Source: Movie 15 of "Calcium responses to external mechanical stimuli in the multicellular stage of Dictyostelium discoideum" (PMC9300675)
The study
The authors image cytosolic calcium with genetically encoded sensors during development of this social amoeba, from aggregation to the migrating multicellular body (slug), and test how slugs behave when mechanically stimulated and which calcium sources matter.

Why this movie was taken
It tests the role of calcium from outside the cells. A slug expressing the calcium sensor GCaMP6s (green, brighter when calcium rises) lies between glass and agar containing 1 mM EGTA, which chelates extracellular calcium. It is pressed from above through the agar with a 5 mm plastic rod, without crushing. The slug is most likely wild type; the matching figure legend is inconsistent and also mentions iplA- (lacking the IP3 receptor homolog). Single panel, epifluorescence, one image every 5 s. The clock (min:s) runs from -01:00 to 03:00; zero is presumably the press. Scale bar 100 µm. Which end is anterior is not marked.

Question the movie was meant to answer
With extracellular calcium chelated, does calcium in the slug change after pressing, and if so when and where?

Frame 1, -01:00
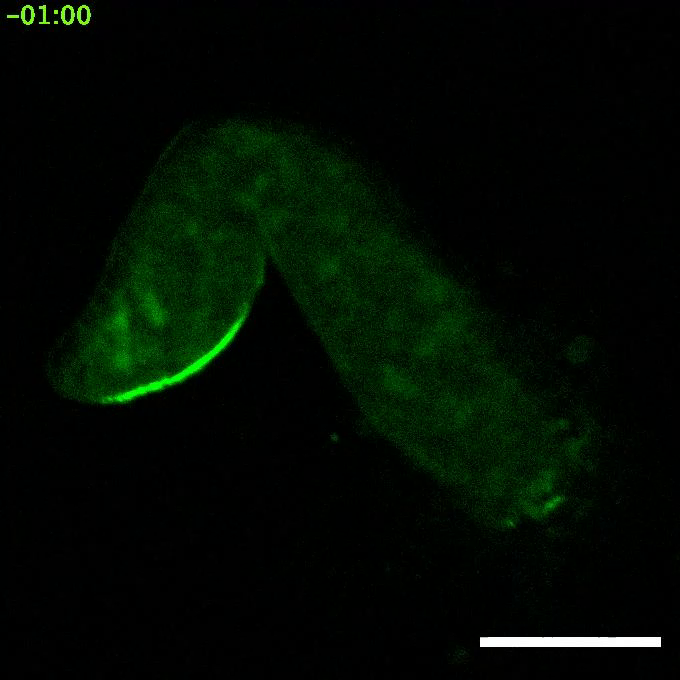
The slug is a multicellular body of tightly packed amoebae that crawls as one unit inside a sheath of cellulose and protein. In slugs generally, prestalk cells lead and prespore cells fill most of the rear, and cAMP signalling coordinates their movement. Each cell keeps cytosolic calcium low by pumping it out or into stores, so a stimulus can raise it quickly, either by entry through plasma-membrane channels or by release from stores, where IplA is a candidate route. With EGTA stripping free calcium from around the cells, entry should be curtailed, so any rise after pressing would point toward stores, provided the chelator gets through the sheath and between the cells.

One minute before the presumed press, the slug appears to be at rest. It is sharply bent, roughly 400 µm long, and GCaMP6s is dim throughout, with slightly brighter patches in the tapered arm that could be cells with more calcium or simply more sensor. The intense line along one flank follows the surface rather than cells, so it is probably light gathered at the edge or sheath, not a calcium signal. The frayed opposite end, with small bright fragments and faint material beyond, is probably the rear shedding cells and sheath, making the tapered end the likely front.

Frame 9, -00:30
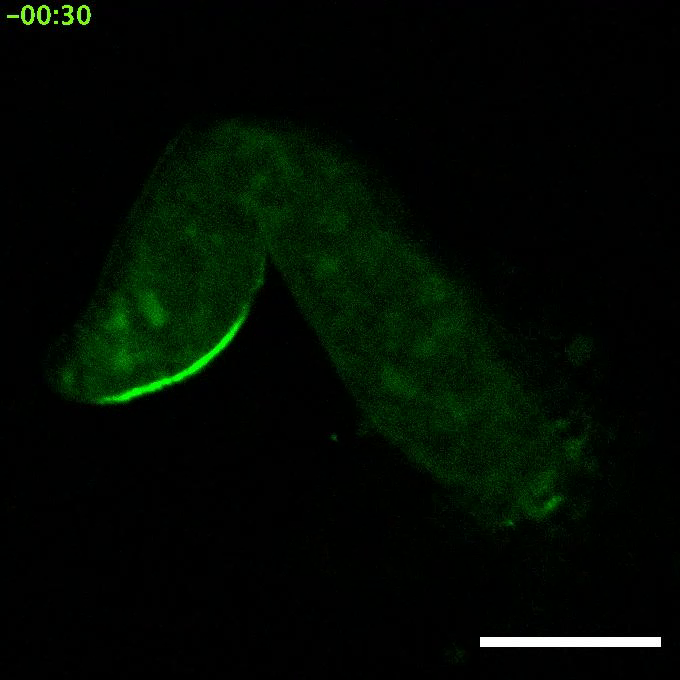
The slug holds a quiet calcium baseline through these 30 s before the presumed press. No wave or coordinated rise of GCaMP6s crosses the body, so any later tissue-wide increase could be set against a steady background. The cells at the presumed front are the least uniform. Their brighter patches persist with only small changes in shape and brightness, which fits cells that carry more sensor or hold slightly higher calcium better than brief spikes lasting a few seconds. A small patch near the extreme tip is clearer by the end of the interval. It could be a minor local calcium rise, or brighter cells shifting into focus.

The outline and bend stay in place, so the slug is not visibly advancing, and the frayed end is still only probably the rear. The intense flank line also holds its place and strength, which supports reading it as an edge effect rather than signalling. This calm says nothing yet about how well EGTA reaches the inner cells.

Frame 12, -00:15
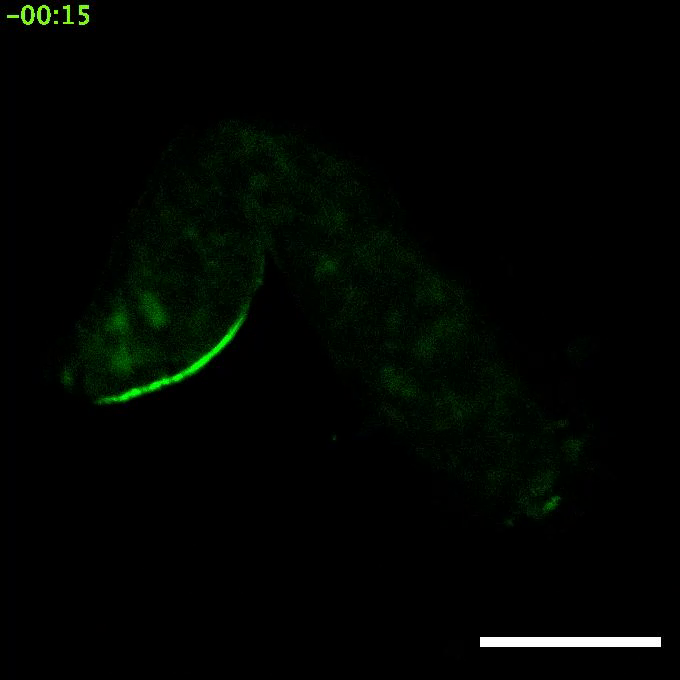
The slug probably stays at resting calcium, even though GCaMP6s looks dimmer along its whole length. The loss comes mainly between -00:25 and -00:20, with a little more by -00:15, and it affects both arms and the faint material outside the body together. Cells pumping calcium out or into stores could lower the sensor signal, but that would not readily dim shed material in step, and no front of change crosses the tissue. A change in stray light or focus as the rod is brought in is likelier, though a small real calcium fall cannot be excluded.

The brighter cells near the presumed front keep their places and much of their signal while the diffuse haze around them fades, which fits lasting differences in sensor or calcium level. The body neither shortens nor shifts, so there is no sign yet of compression. The steady baseline I described earlier no longer holds: any response to pressing should be judged against this dimmer level.

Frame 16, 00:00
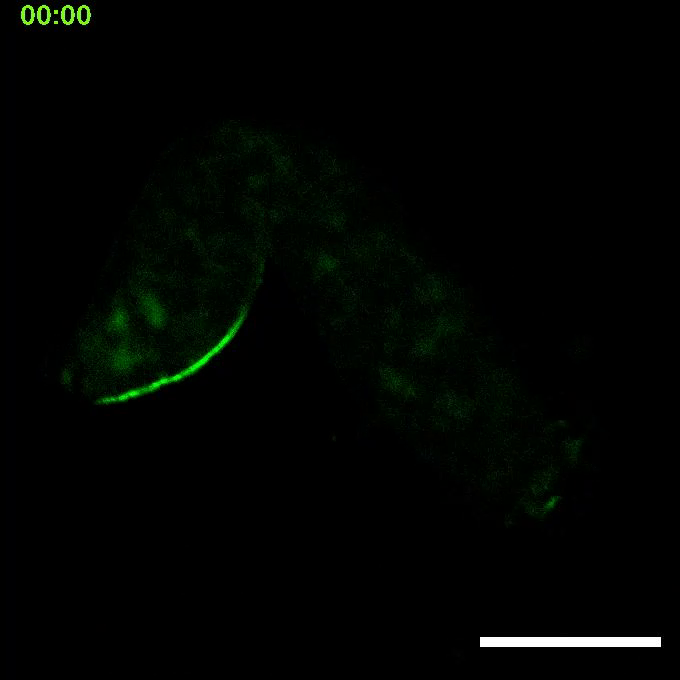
The slug reaches the presumed press still at resting calcium: no cell group brightens in GCaMP6s and no wave starts at the tip, the bend or the frayed end. The signal drifts slightly lower in both arms, and the flank line becomes a little thinner and fainter with them. Because that line probably isn't a calcium signal, its parallel loss favours a change in light or focus over cells clearing calcium further.

The brighter cells near the presumed front keep their positions, and the bend and outline hold, so the tissue shows no compression yet. This doesn't show that the slug ignores pressure. The image at zero may precede contact, or come too soon after it for calcium to build up and the sensor to report it. The next images, 5 s apart, are the first fair test of whether cells can respond with outside calcium chelated.

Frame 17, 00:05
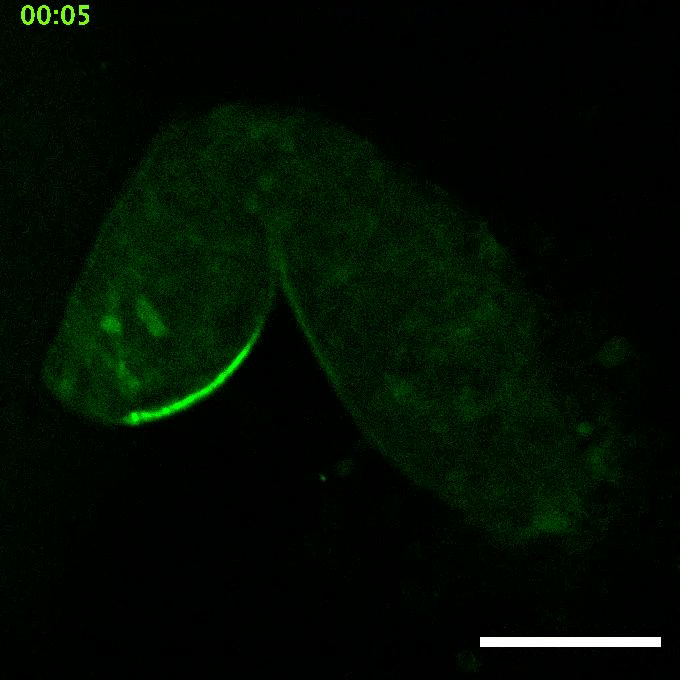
The slug is now clearly being pressed, and its cells yield as one body. Squeezed from above, the packed cells spread sideways: each arm becomes roughly 45-50% wider than at the start of the movie, the presumed rear arm gaining most, and their facing flanks move toward each other and narrow the cleft. The outline stays continuous, so the sheath and cell adhesion appear to hold. Such a passive change fits flattening far better than crawling within 5 s.

Calcium is probably still at rest. GCaMP6s lifts through both arms at once, with no origin or travelling front, but only to about the level the slug had before it dimmed at -00:20, and the empty surroundings and loose material outside the slug brighten in the same step. The lift therefore looks like the return of background light or focus under the rod rather than release or entry in the cells. The brighter cells near the presumed front sharpen rather than flare. A fainter line now appears on the facing flank, which supports reading the intense line as a surface effect. This flattened, refocused image, rather than the dim one at zero, is the fair baseline for any response.

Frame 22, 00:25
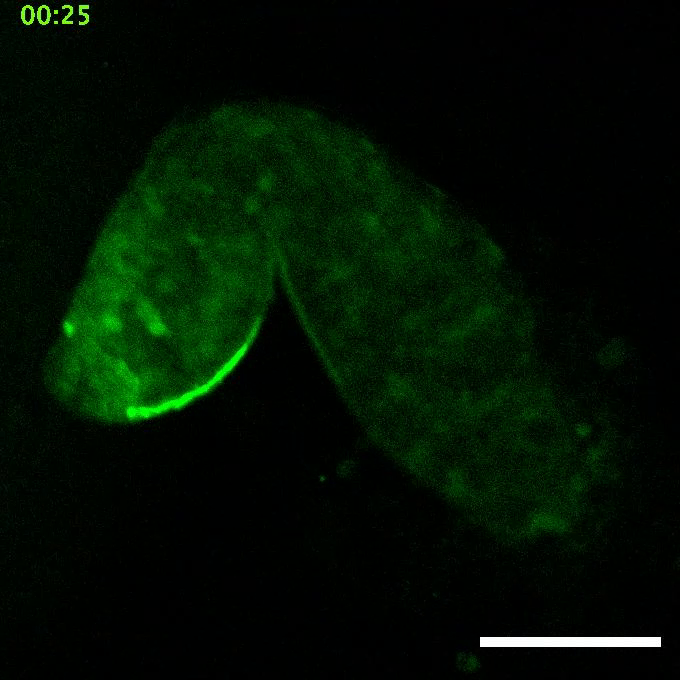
The slug now raises cytosolic calcium with outside calcium chelated, but late and unevenly. Its cells stay near the 00:05 level for about 10 s. A small spot, probably one cell, then brightens on the outer flank near the presumed front by 00:15. Neighbours along that flank follow clearly at 00:20, and by 00:25 GCaMP6s is up through most of the tapered arm, fading toward the bend. The rear arm gains only slightly. The outline and loose material barely change, so flattening or stray light cannot readily explain this local rise.

The source is not shown. Single amoebae squashed under load raise calcium only if outside calcium and the Piezo channel are present, and IplA is not needed for their behavioural response to load (PMC7007555), so a rise under EGTA points either to stores used differently in the slug or to residual entry where EGTA penetrates poorly. Release from acidic stores has been argued to be active in prestalk cells and suppressed in prespore cells (PMC2890595), which could favour the front, but uneven pressure could also bias the rise. The previously bright cells gain signal along with their surroundings, so they respond too.

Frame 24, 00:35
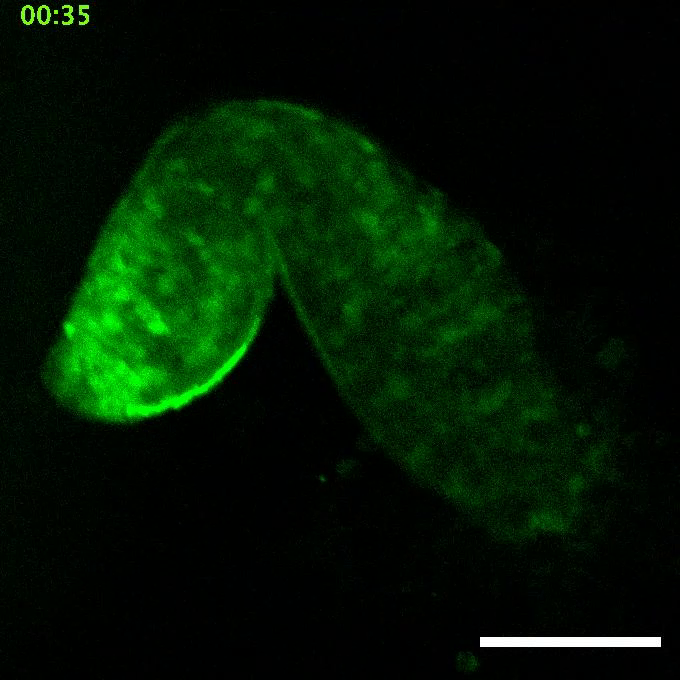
The slug's calcium response is still building and now involves cells in both arms, strongest near the presumed front. GCaMP6s climbs at 00:30 and more steeply by 00:35 across the tapered arm, most in a band of cells just behind the tip. The outermost tip cells stay dimmer, so the response does not simply grow toward the end. The spot that brightened first now hardly stands out, so it was an early responder rather than a lasting source.

In the rear arm, scattered cells brighten, most clearly along the outer flank just past the bend, while tissue at the inner bend lags. They start on average about 5 to 10 s after the front arm, and those nearest the bend are ahead of those further back. The response therefore has both a mosaic and a graded delay along the body: cells with different thresholds could produce it, and so could a signal passed rearward from cell to cell. Bend tissue does not clearly rise before the cells just beyond it, so a simple relay through the bend is not shown. The outline and loose material hardly change, so the rise is cellular, from stores or from residual entry where EGTA is scarce.

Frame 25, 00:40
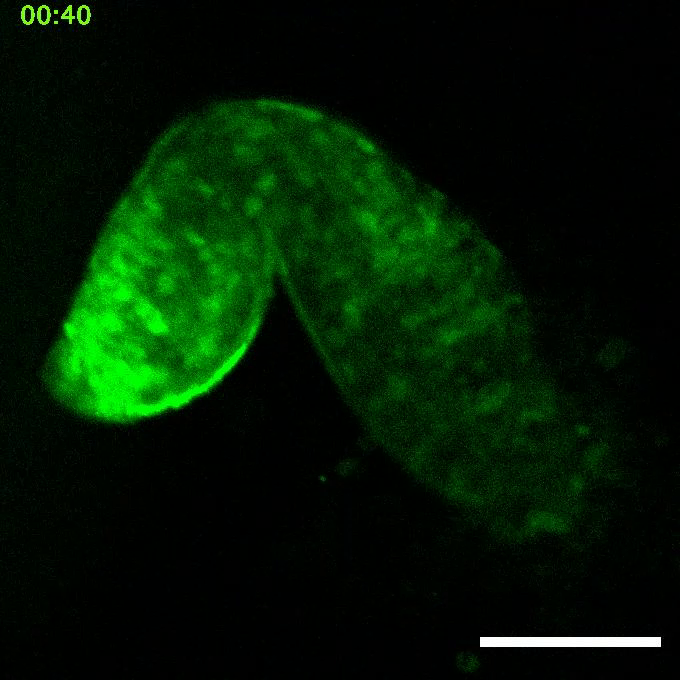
The slug's calcium is still climbing about 40 s after the presumed press, and the cells near the presumed front are pulling further ahead. GCaMP6s rises most in the band behind the tip and up the outer flank, where cells that were separate bright patches now merge. The display there is close to its maximum, so the true peak may be hidden. The interior of this arm lags, with dim cells beside bright ones, and the outermost tip stays low, perhaps because it holds less sensor or sits out of focus.

Around the bend and along the outer flank just past it, cells gain modestly in place, while the far rear is nearly unchanged. Loose material doesn't brighten, so this isn't a general change in light. Such a slow, graded build-up would fit release outpacing calcium pumping, with front cells holding fuller stores or responding more strongly, but uneven pressure or patchy EGTA access could give the same gradient.

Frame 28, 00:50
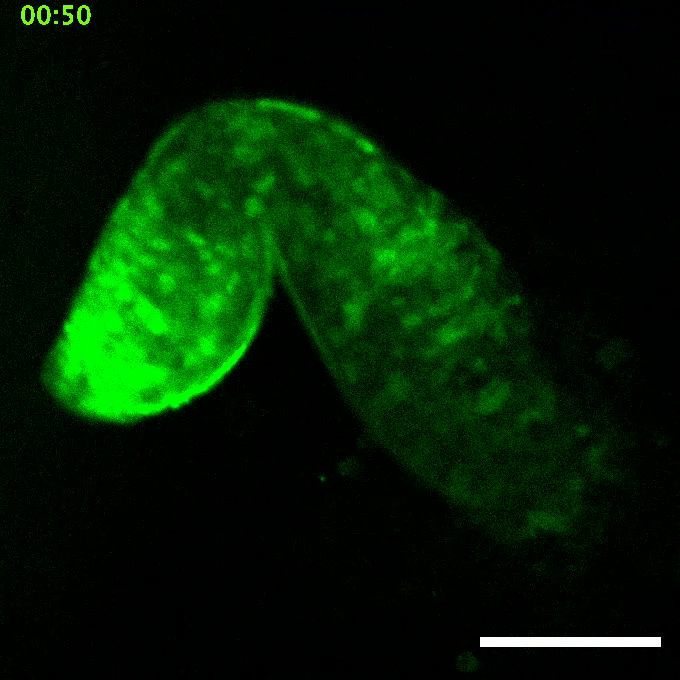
The slug's cells are still gaining calcium 50 s after the presumed press, with no sign of recovery. Behind the presumed tip, GCaMP6s patches fuse into a broad zone at the display limit, so a plateau there would go unseen. Cells further back along the outer flank and in this arm's interior keep brightening, and the extreme tip remains dimmer.

In the rear arm, the response strengthens mainly among cells in the outer half past the bend. They brighten in place as separate, often elongated patches, while the inner bend stays low and the far rear barely changes. Cells just past the bend are well advanced and those further back trail them, so activity is building rearward along this arm, on average, even though no sharp front is seen. Differences in sensitivity, store content or pressure could order the cells this way, as could a slow relay. The tissue edge brightens with the cells beneath it, both along the outer rim of the bend and at the tip end of the intense flank line, so these edges gather tissue light; the middle of the flank line was near the display limit from the start and cannot show a rise. A sustained rise under EGTA means supply to the cytosol still exceeds clearance, whether from stores or residual entry.

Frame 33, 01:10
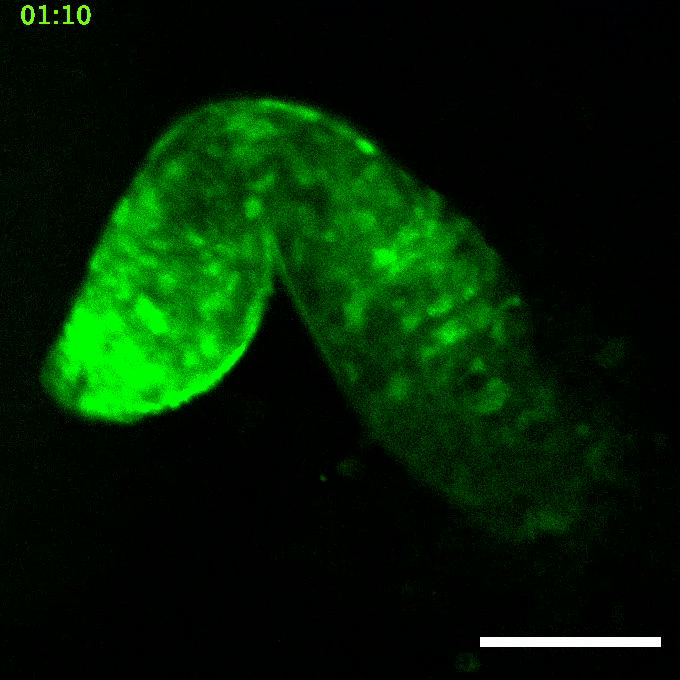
The slug's calcium response is levelling off near the presumed front: the steep climb has given way to a short plateau, as expected if pumping and any return to stores now nearly match release or entry. In this arm GCaMP6s gains a little more until about 01:00, then eases slightly by 01:10, most visibly along the outer flank back from the tip. The zone at the display limit hides whether its cells have peaked.

Rear-arm cells are at an earlier stage. In the outer half past the bend they strengthen until about 01:05, and those further back are still climbing at 01:10, so the turn from rise to fall reaches the rear later than the front. A few rear cells become compact bright spots beside neighbours that stay dim, and cells at the bend also gain. The far rear doesn't join and is essentially unchanged. Cells brighten in place, so this mosaic shows cell-to-cell differences in sensitivity or stores, and the rearward delay lies on top of it. One compact spot on the outer surface just past the bend grows steadily brighter, so a superficial cell there is probably responding rather than the edge merely gathering light.

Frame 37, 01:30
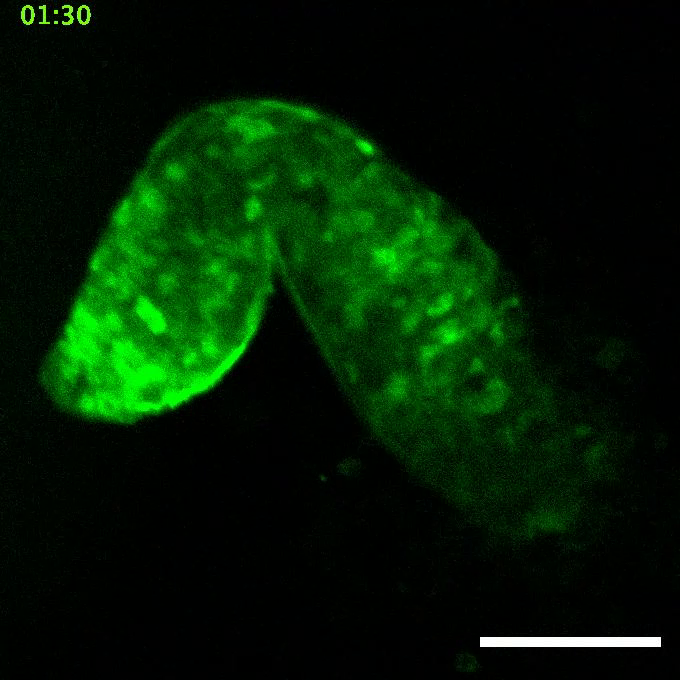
The slug has begun to recover: cells near the presumed front are now clearing cytosolic calcium faster than it enters or is released. GCaMP6s falls steadily from 01:10, and the zone at the display limit breaks into separate bright patches with dimmer cells between them. The interior of this arm leads, having lost about 40% of its rise by 01:30, and its outer flank fades in place with it. So the plateau was brief, and 01:10 was just past the turning point.

Recovery is staggered along the body. Outer rear-arm cells just past the bend lose about a fifth of their rise, while those further back keep gaining until about 01:20 and have barely begun to fall; a patch of cells at the bend is also only now at its peak. One elongated patch behind the tip, perhaps one or two cells, stays bright, but it is still at the display limit, so its true course is hidden. Loose material hardly changes and some cells rise while others fall, so bleaching or a general light change fits poorly. Pumping into stores or out of the cell probably drives the fall, perhaps as stores run down. The outline holds, so the slug need not change shape for calcium to fall.

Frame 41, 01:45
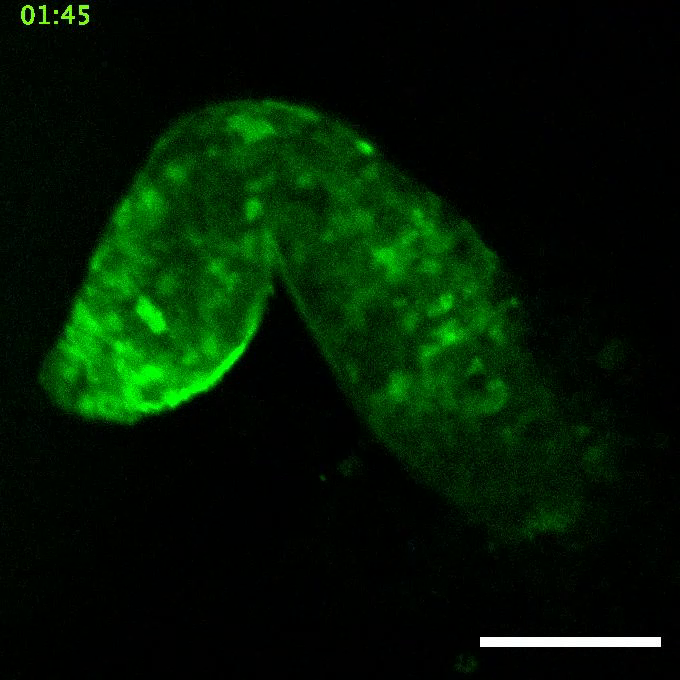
The slug keeps recovering, and both arms are now clearing calcium, as expected if pumps outpace release and any entry. Near the presumed front, GCaMP6s falls step by step in the band behind the tip, which drops below the display limit except in a few patches. The outermost tip now differs less from the tissue behind it, so the front's lead is shrinking. The fade happens in place along the outer flank and interior, again with no sharp clearing front.

Rear-arm cells have joined in earnest: over these 15 s they lose close to a fifth of their rise, nearly the same share as the front, although their mosaic of bright spots persists. So the front falls most in brightness largely because it rose higher and turned earlier; its cells need not clear calcium faster. The patch of cells at the bend, which did not stand out soon after the press, falls only slightly, so it holds calcium that rose late rather than simply carrying more sensor. The elongated patch behind the tip is only now leaving the display limit, so rich sensor and slow clearance remain equally possible there. No second rise appears, so the press seems to have triggered one prolonged transient so far.

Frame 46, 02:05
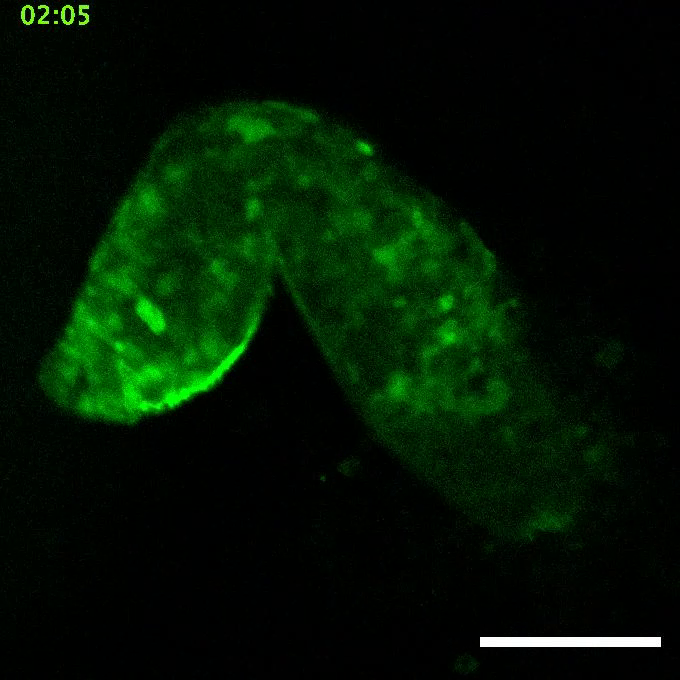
The slug is still clearing cytosolic calcium, and recovery now involves both arms more evenly. Near the presumed front, GCaMP6s falls gradually in place, leaving the band behind the tip a loose mosaic of moderately bright cells that no longer stands far above the outermost tip. In the rear arm, several of the bright spots past the bend shrink or dim; their recovery runs later than the front's, as their rise did. The far rear and loose material change little, which again argues against bleaching or a light change as the main cause.

The elongated patch and the cells at the bend are falling too, but more slowly than their surroundings. The patch is still about 2.5 times its level just after the press, while the tissue around it is less than twice, and the bend cells were inconspicuous then. Extra sensor alone would scale a cell's whole course without slowing its return, so these cells probably clear calcium slowly or keep releasing it, and the patch may carry more sensor as well. The flank line thins as nearby tissue fades, as expected if it gathers light from those cells. With no renewed rise, pumps probably still outpace release, which may be waning as stores empty or channels close.

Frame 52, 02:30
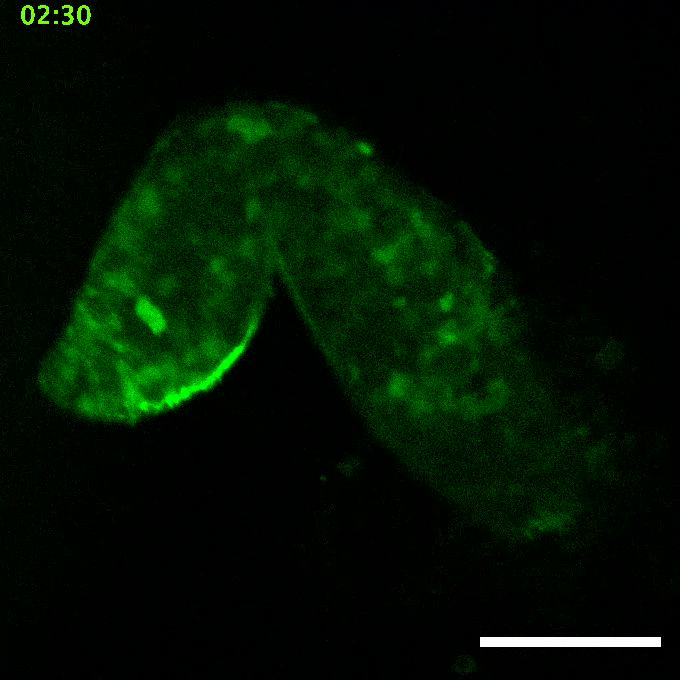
The slug is in the late, slow phase of recovery: its cells still clear cytosolic calcium, but each 5 s step is now small, as expected when pumping slows as calcium approaches rest. GCaMP6s falls furthest in the band behind the presumed tip and along the outer flank. As its haze thins, narrow, streak-like cells stand out near the tip, and this end looks only modestly brighter than the rear arm. Bright spots past the bend also soften in place. No cell group rises again, so the press, still without a marked shape change since the early flattening, has produced one transient.

The elongated patch is dimming as well, but it lags: it remains more than twice as bright as just after the press, when nearby tissue is about one and a half times its own starting level. Its neighbours' faster return makes slow clearance or continuing release there likelier than extra sensor alone. Cells at the bend now dim clearly, so much of their signal was transient calcium that simply peaked late. With the fade now this mild and shared by both arms, a little bleaching could contribute.

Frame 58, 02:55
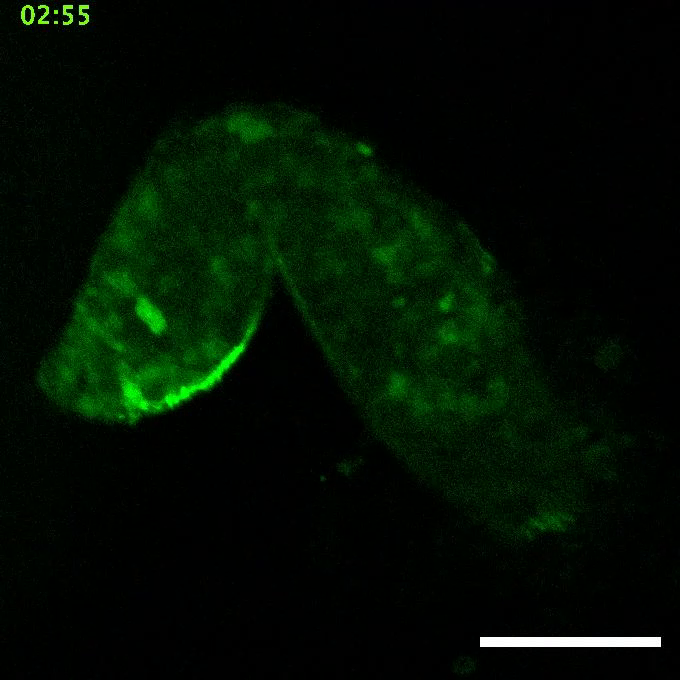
The slug is close to the end of its calcium transient: most cells are still clearing cytosolic calcium, but only slowly. GCaMP6s slips a little lower through the interior of the arm near the presumed front, along its outer flank and among the spots past the bend. All of these dim in place, as expected from pumping in each cell. The front arm's interior and tip band keep less than a tenth of their rise, and rear-arm cells past the bend about a sixth to a quarter, so full recovery isn't reached and the rear is last; bleaching could account for part of so mild a fade.

One small patch goes against the trend. At the tip-side end of the intense flank line, a narrow streak becomes a brighter, compact wedge from about 02:40 and stays so. One or two cells may be raising calcium again, or a bright cell may be shifting into focus; neighbours don't follow. The elongated patch is still about twice its level just after the press, while tissue around it is about a third above its own, so its cells recover slowly whatever their sensor content. Overall, the press was followed by a delayed, minutes-long transient despite EGTA, consistent with a large store contribution but not proof of it, since EGTA's reach between the cells remains unknown.

